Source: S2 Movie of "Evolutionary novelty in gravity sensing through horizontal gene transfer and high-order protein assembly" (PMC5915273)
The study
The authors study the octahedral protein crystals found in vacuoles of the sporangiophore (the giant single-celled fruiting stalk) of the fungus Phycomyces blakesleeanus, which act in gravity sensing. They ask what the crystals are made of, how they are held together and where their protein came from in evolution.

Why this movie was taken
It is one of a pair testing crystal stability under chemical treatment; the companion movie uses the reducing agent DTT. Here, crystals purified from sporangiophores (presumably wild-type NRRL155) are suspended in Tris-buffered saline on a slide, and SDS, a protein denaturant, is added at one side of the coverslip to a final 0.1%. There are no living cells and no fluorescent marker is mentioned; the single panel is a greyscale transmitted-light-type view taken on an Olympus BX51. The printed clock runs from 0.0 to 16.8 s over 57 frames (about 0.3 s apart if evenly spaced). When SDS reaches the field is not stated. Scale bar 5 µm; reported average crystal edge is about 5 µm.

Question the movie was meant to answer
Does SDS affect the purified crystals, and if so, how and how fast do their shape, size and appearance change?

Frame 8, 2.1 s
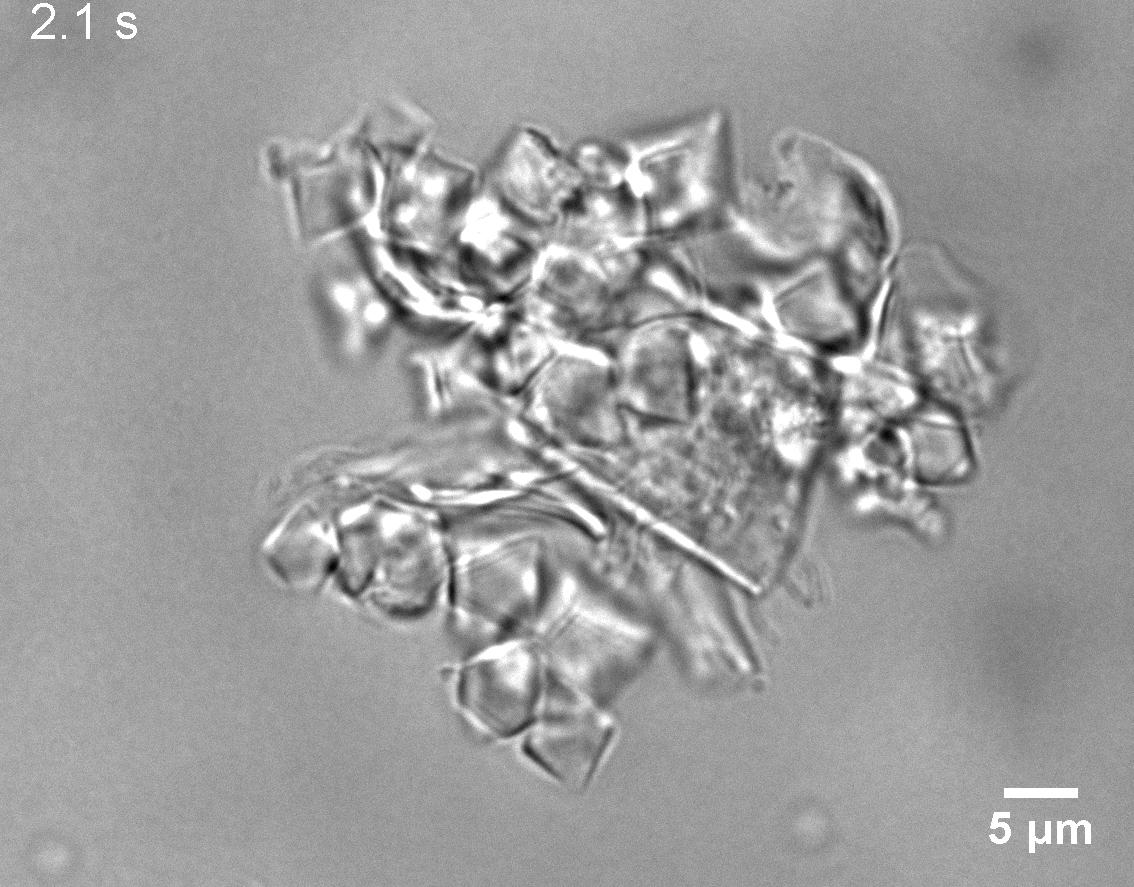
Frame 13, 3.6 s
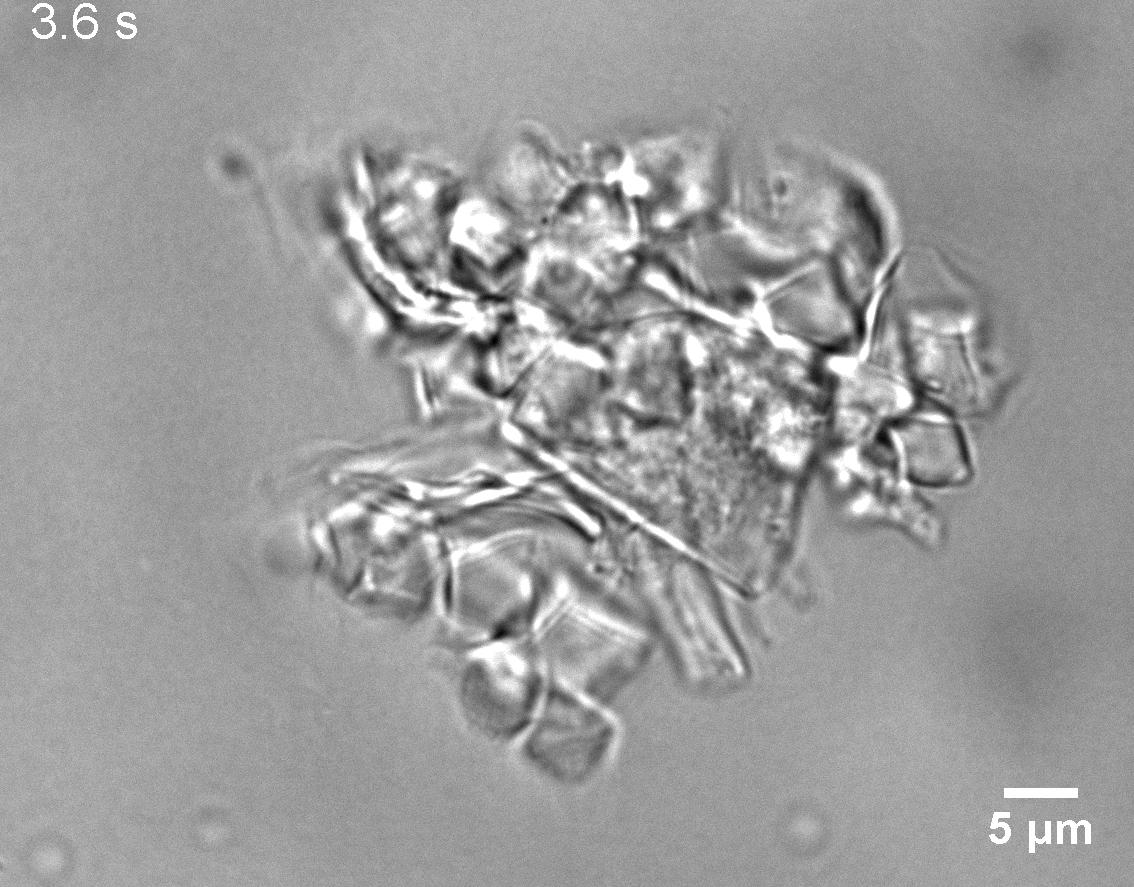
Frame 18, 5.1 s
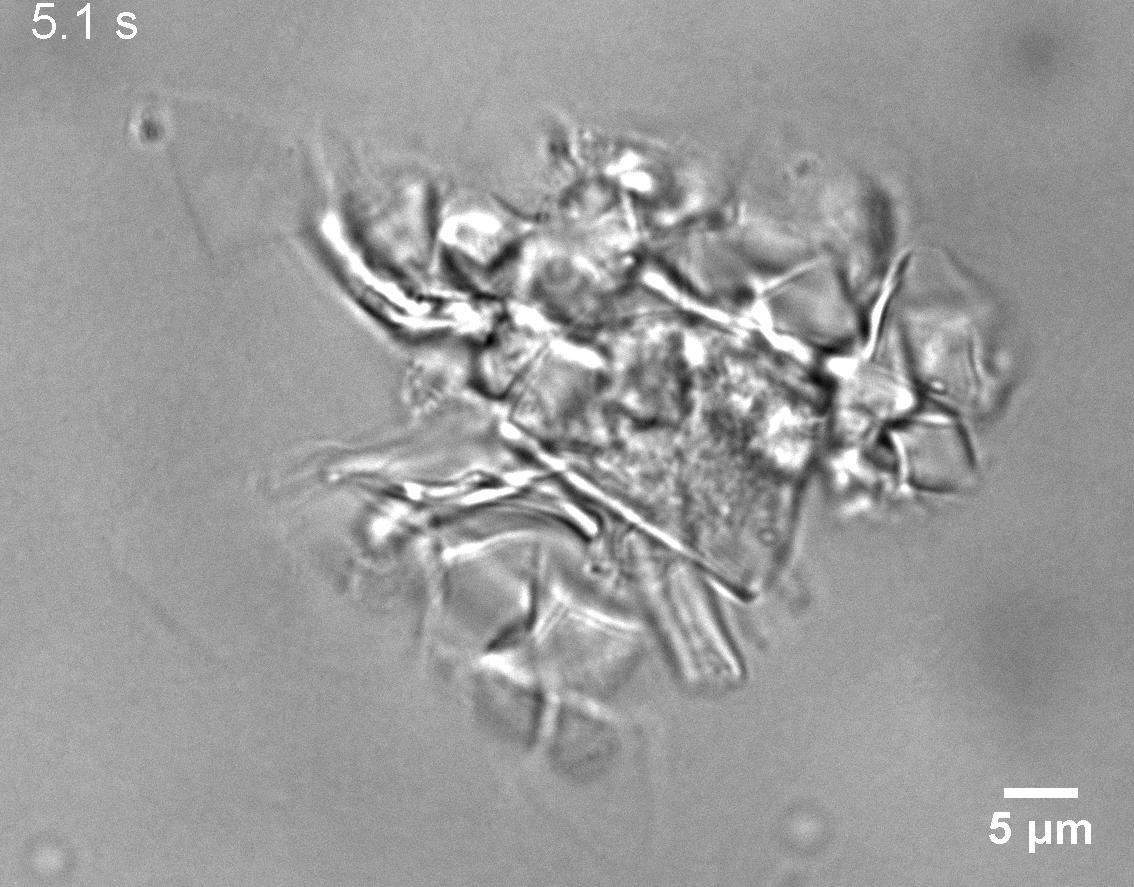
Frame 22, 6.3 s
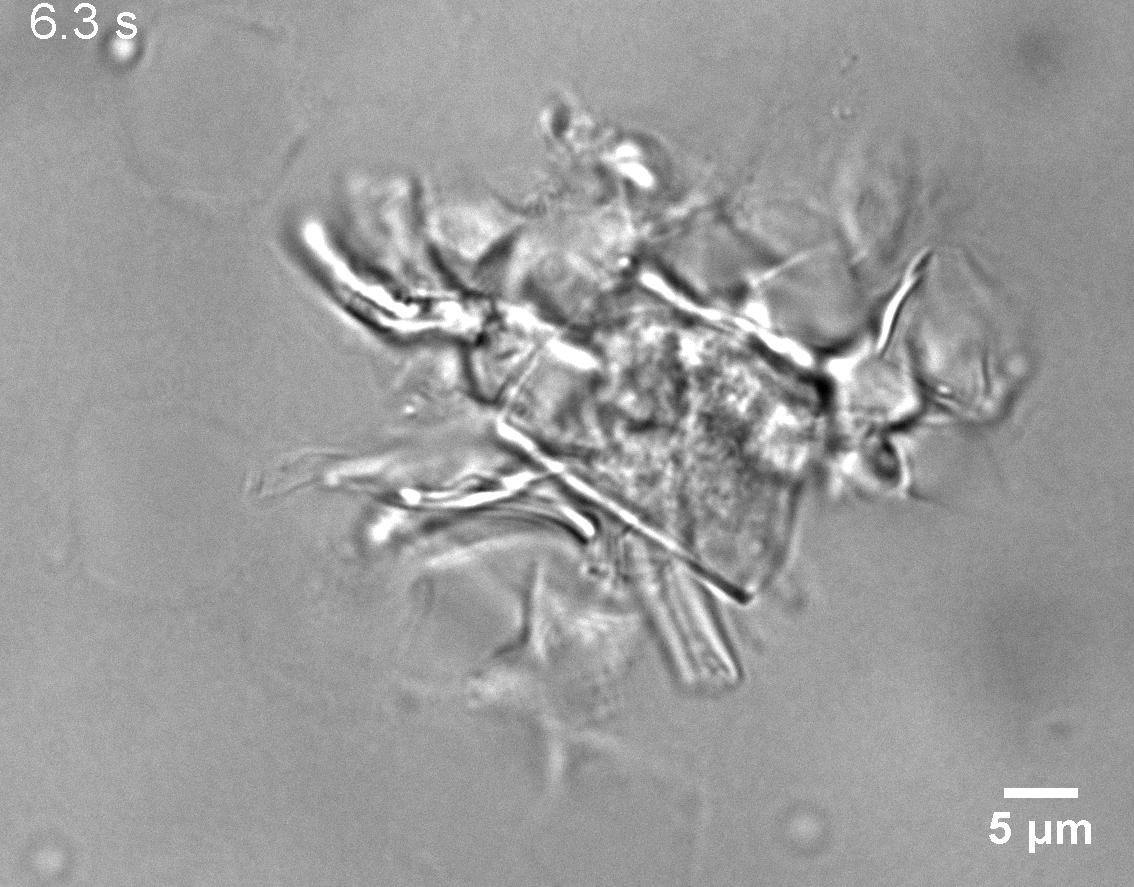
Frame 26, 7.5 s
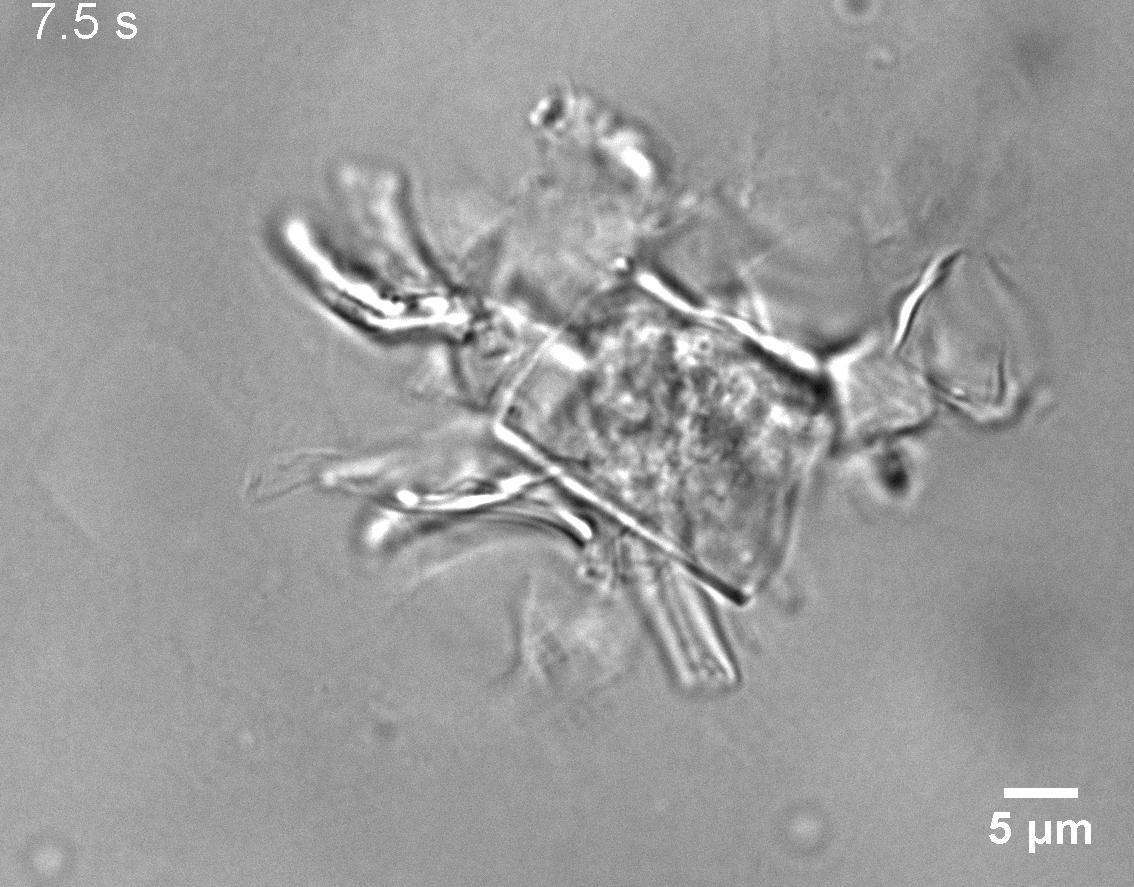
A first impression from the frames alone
SDS turns crystals into large, bounded gels that stop swelling and keep straight sides instead of dissolving. Seen: faint closed outlines grow to about 12-13 µm from crystals of about 5 µm. One then drifts away whole. The other keeps faint straight edges and a corner to the end, roughly 10 s after its fast growth ended. Established: SDS breaks noncovalent contacts but leaves covalent bonds intact, and a crosslinked network swells to a limit. Inference: a second, SDS-resistant set of links, possibly disulfides, runs through the whole crystal and stores its shape. The kept corner suggests the links are spread fairly evenly and were present before SDS arrived. If swelling is equal in all directions, a more than twofold linear change means roughly tenfold or more in volume.

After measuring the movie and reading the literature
One detergent-swollen crystal leaves a lasting cornered ghost
When detergent reaches a cluster of gravity-sensing fungal protein crystals, two crystals were seen to swell into faint closed bodies at least twice as wide, and one of them kept a corner and an edge for about ten seconds instead of vanishing.

The tests that would decide the mechanism come first, because they are missing. Nothing here labels the protein, washes out SDS, adds DTT afterwards or follows crystals for minutes. The one content test possible, brightness and texture inside ghost B, found no difference from buffer. The network is therefore inferred.

Phycomyces gravity-sensing crystals are made of OCTIN, cut into p55 and p14. The paper says that in SDS they "swell and dissolve". The first reader saw two of them become large bounded bodies.

Both swellings are real. Crystal A's outline moves away from an angular core, which is gone by frame 20, and reaches about 13 µm while still growing; it then leaves the field. Crystal B goes from about 4-5 µm to 12-13 µm by frames 19-24, then creeps to about 14 µm. B's left edge still scores 6.9 at 16.2 s against a matched pre-SDS 2.1, and its corner stays at 116-124 degrees as the body turns. Its upper edge loses nearly half its contrast. Slowing is therefore shown in 1 of 2 tracked crystals, and a lasting ghost in 1 of 3 outlines followed: A's fate is unknown, and C falls from 23 to near background in two seconds and is at background later.

The DTT movie shows what straight sides can and cannot mean. Crystals there also swell with straight edges, then lose them by 20 s. Faceted swelling is not a signature of disulphides; only longer cohesion could be, and that rests on one SDS crystal, one cluster per treatment and different optics.

The paper supports disulphides within p55 and shows that some p55 resists SDS alone but not SDS plus DTT. It also argues against a permanent network: after 30 minutes in weaker SDS most p55, by eye, no longer pellets, and the authors' model has finite sub-assemblies joined non-covalently. Fig 4 repeats the SDS/DTT fractionation for bacterial protein only.

The most economical reading is a swollen body, still connected for about ten seconds, probably on its way to dissolving. Slow dissolution without any second network explains nearly as much. An empty film is less likely, given the fixed corner and the core inside A, but the blank interior keeps it open. Engineered disulphide-linked lysozyme crystals that keep shape are the nearest outside case. What is added is a measured intermediate that the word "dissolve" leaves out, in one crystal.

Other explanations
1. Slow dissolution intermediate held by remaining non-covalent contacts, no second network needed. FOR: straight sides also survive swelling in DTT for some seconds before break-up; most p55 ends up soluble; B's upper-left edge fades and C is lost. AGAINST: B's left edge barely fades over 8 s. About 40%; overlaps with a transient disulphide body.
2. Surface film or membrane without protein. FOR: only a rim is detected and the interior matches buffer; sheet-like debris is present. AGAINST: SDS should break lipid, an empty sac should round up, yet B keeps its corner; A has a shrinking core inside. About 14%.
3. Diffusing front or optical halo. AGAINST: sharp edges above matched nulls, turning with constant angle. About 3%.
4. Apparent growth from defocus. The bead on A changes from dark to bright, so z motion exists, but defocus does not make a core inside a larger angular outline. About 5%.

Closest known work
Nearest opened: PMC5915273 (source) reports SDS swelling and dissolving of these crystals, partial SDS resistance of p55 and its disulphides. Left as new: a coherent cornered ghost lasting about 10 s in one crystal, with measured size.
PMC9213883 (opened, passages): engineered disulphide cross-linked T4 lysozyme crystals keep shape where uncross-linked ones dissolve, even after losing diffraction at denaturing pH. Same: shape outlasting order. Differs: engineered; no SDS and no large swelling in the passages read.
PMC10606370 and PMC8748998 (not opened, abstracts only): disulphide microgels degraded by reductant; protein hydrogels with denaturant-dependent swelling. Both are made materials.
Ten searches gave no report of such ghosts of a natural protein crystal; only openly licensed titles and abstracts are searched.

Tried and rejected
Plateau in A: rejected, still growing. Plateau in B as a full stop: narrowed to slowing. Straight sides as proof of covalent links: rejected, DTT crystals swell with straight sides too. All crystals leave lasting ghosts: rejected; C is lost and others turn grainy. Protein inside B from brightness or texture: nothing detected. Lower-left outline persistence (4.5-5.7 against null 2.25): not used, because the best segment runs into a debris particle. C's early scores: not used, since the intact crystal itself scores high. Automatic edge lengths: unreliable in about half the frames. Densitometry of Fig 3D: not possible from the script; bands judged by eye.

